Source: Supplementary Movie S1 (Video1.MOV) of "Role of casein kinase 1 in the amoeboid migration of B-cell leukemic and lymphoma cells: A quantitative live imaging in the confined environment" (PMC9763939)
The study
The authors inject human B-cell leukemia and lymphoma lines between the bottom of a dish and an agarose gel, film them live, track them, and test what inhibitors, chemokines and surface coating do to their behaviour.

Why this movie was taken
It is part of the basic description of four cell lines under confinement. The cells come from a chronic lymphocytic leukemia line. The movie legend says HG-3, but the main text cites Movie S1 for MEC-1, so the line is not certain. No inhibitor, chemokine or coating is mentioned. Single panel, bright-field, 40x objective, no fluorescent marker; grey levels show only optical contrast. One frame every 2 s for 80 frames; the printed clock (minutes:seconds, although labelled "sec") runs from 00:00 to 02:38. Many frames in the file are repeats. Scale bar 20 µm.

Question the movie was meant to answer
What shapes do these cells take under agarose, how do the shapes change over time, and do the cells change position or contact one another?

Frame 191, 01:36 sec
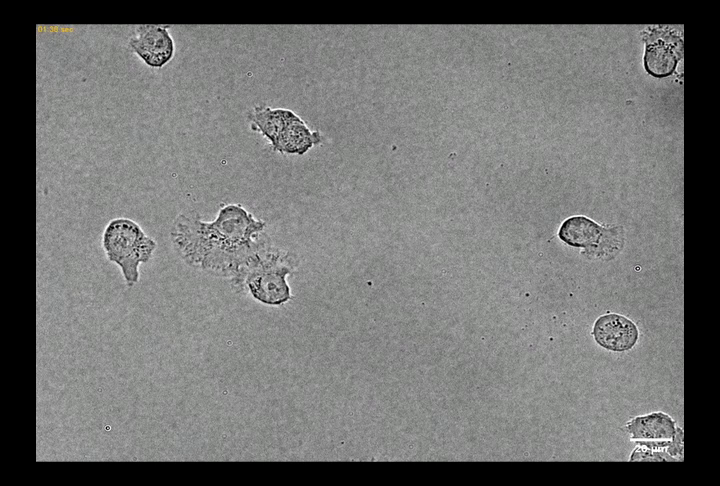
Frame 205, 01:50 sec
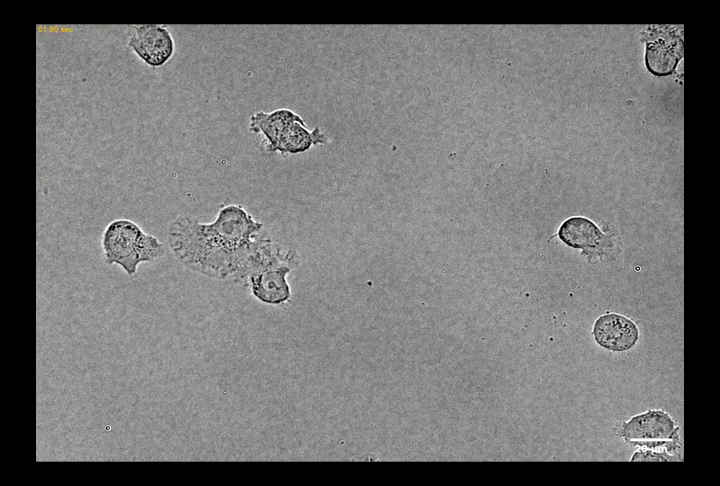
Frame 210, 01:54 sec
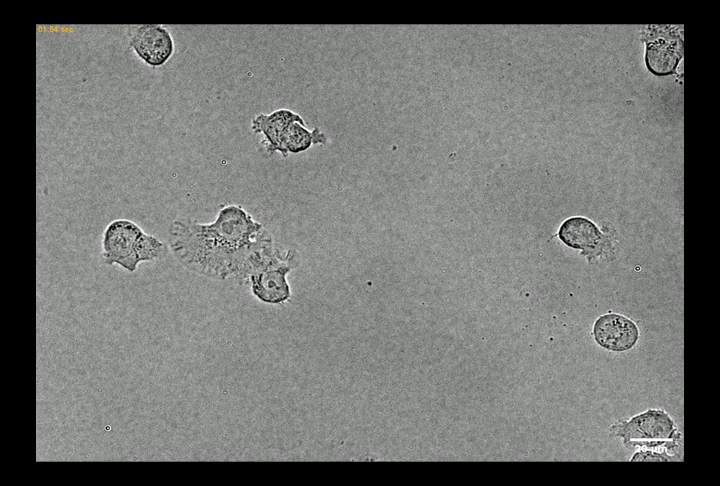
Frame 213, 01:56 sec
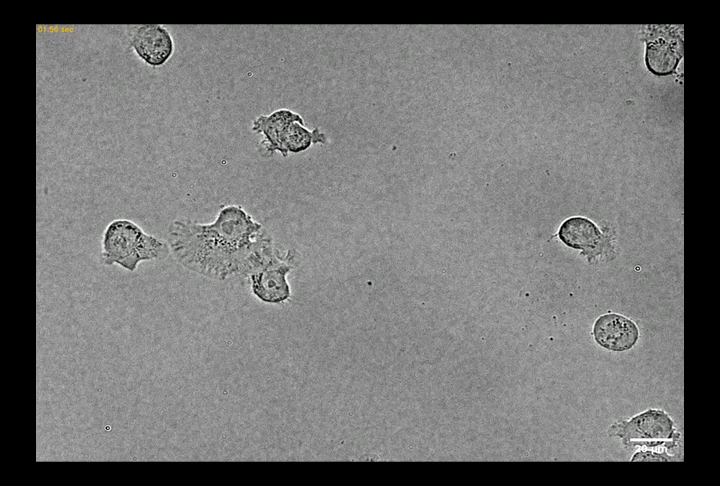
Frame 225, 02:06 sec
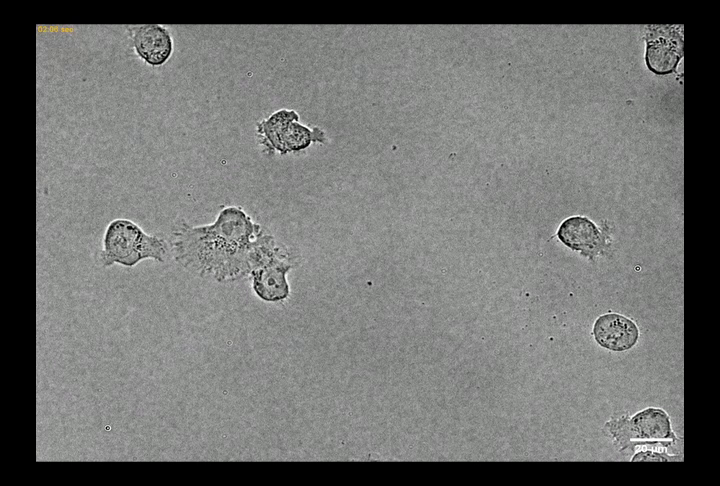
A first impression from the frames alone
A bright, ring-edged spot forms at the interface of two touching cells, persists and then shrinks. Seen: no comparable spot is visible at 01:26. A small bright spot appears in the notch at about 01:34-01:36, stays beside the nucleus, gains a rounder dark-edged outline by about 02:00-02:06, and becomes smaller and fainter from about 02:28. The notes do not mention it. Established: leukocytes can form macropinosomes from ruffles, and fluid can be trapped between overlapping sheets. Inference: it could be a macropinosome or vacuole, or a fluid pocket sealed between the two cells and the gel as the neighbour fills the abandoned flank. The second reading would give a visible marker of when the sheets close over each other. A refractile particle or locally thick fold is also possible.

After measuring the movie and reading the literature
A bright spot where two cells meet
Where two leukemia cells squeezed under a gel meet, a notch beside one cell fills with a bright, incomplete ring around a dark dot and then collapses to a slit; it most resembles the bright optical fringe of a closing gap, but this is one event and no dye or depth scan shows what it is.

The deciding tests, fluid dye, membrane dye and depth scan, do not exist for this movie. What follows is one event at one contact.

Two HG-3 leukemia cells, flattened under agarose, spread toward each other. The central cell has a notch beside its nucleus where a front has been withdrawn, and the neighbour's sheet advances along that flank. The first reader saw a bright, ring-edged spot form there and shrink.

The spot is real, but its description needs correcting. A bright arc is already present at about 1:14 and plain at 1:26, and the same notch carried an arc in the first 20 s. The arc wraps round a dark dot; by 2:06-2:26 about 70% of its rim is strongly bright. Its area doubles to about 40 pixels (9.5 µm²) and abruptly halves near 2:28, with little fading. The ring is never complete at a moderate threshold (0 of 25 frames).

The most likely reading, at about 60%, is a notch lit by ordinary edge halo with a small process or fragment in it. The rim is about as bright as other margins, the core is as dark as cell material, the dark dot precedes the ring, and the nuclei approach by 9 µm.

Three results go against a simple squeezed gap. The spot grows while the cells are already converging. No bright bridge joins it to the outer halo. A faint veil edge may cross the notch. A macropinosome therefore stays possible at about 23%, since cups closing into rings are how macrophages form them (PMC2726762); but this structure shows no clear inward travel and ends as a slit. A sealed pocket of fluid, the more interesting reading, gets about 15%. A dish particle or focus shift is unlikely.

The full sequence was seen in neither of two comparable movies. The crowded MEC-1 movie has bright gaps at about 5 of 8 sites viewed, with fragments and granules at the others; the MINO movie gives none. Bright gaps with dark contents are thus not special to this contact, but nothing wider can be claimed.

The paper does not report the event. Figure 1B appears to show these two cells at the start, notch already bright; Figure 4, Image4 and Table3 concern uropod vesicles in MEC-1, and the supplementary captions read describe other assays. What is left as new is one unexplained instance, of low interest.

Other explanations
1. Macropinosome or vacuole of the central cell, about 23%. For: arc becomes ring, grows, then shrinks, and is not joined by a bright bridge to the outer halo. Against: arises in an existing notch, shows no clear inward travel relative to the margin, ends as a slit, and the rim is bright with a dark core (depends on focus, so weak). 
2. Local fold or thickening of a sheet, about 11%: not separable without z. 
3. Refractile particle, about 3%: size and shape change and it moves while dish debris does not. 
4. Focus change, compression or repeated frames alone, about 3%: debris and other halos stay steady; filtering may still sharpen the ring. 
A truly SEALED pocket is a sub-case of the best explanation, not an addition to it: about 15%. The outline is incomplete at +40 in 25 of 25 frames, which does not support a seal but, being optical contrast, does not exclude one.

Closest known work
Nearest opened paper: PMC2726762 (selected passages): in M-CSF-treated macrophages, cup-shaped ruffles close into macropinosomes under phase contrast, with uptake shown by fluid dextran. Same: arc-to-ring closure. Different: inside one cell, stimulated, dye-proven; here at a two-cell seam, unstimulated, no dye. 
Only abstract openings seen: PMC8355319 (macropinosomes form mostly by collision of ruffles); PMC10656516 (hydraulic microlumens at cell-cell contacts); PMC5364506 (phase-contrast halo as artefact; different optics from this bright-field movie); PMC3559283 (macropinocytosis in a B-lymphoma line, so the vesicle reading is possible). 
Left as new: only this single instance in a CLL line under agarose. Searches found no report of it, which is weak evidence of absence.

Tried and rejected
Sudden appearance at 1:34: rejected, the arc is earlier. Bright disc with dark edge: rejected. Static particle: rejected by motion and shape change. Two summed halo undershoots as the dark core: rejected, free halos have none. Final slit joined to the free-margin halo: tested and not supported (saddle 0 to +9 from 2:18 to 2:38). Complete bright ring: not supported at +40 (0 of 25 frames). Steady shrinking with convergence: contradicted by the growth at 1:40-2:06. A fixed-window core search jumped between features; the outward track in a check also jumps to the cell margin after about 2:30, so only loss of ring shape is used there. The ring detector also hits debris and granules, so it does not identify vesicles.

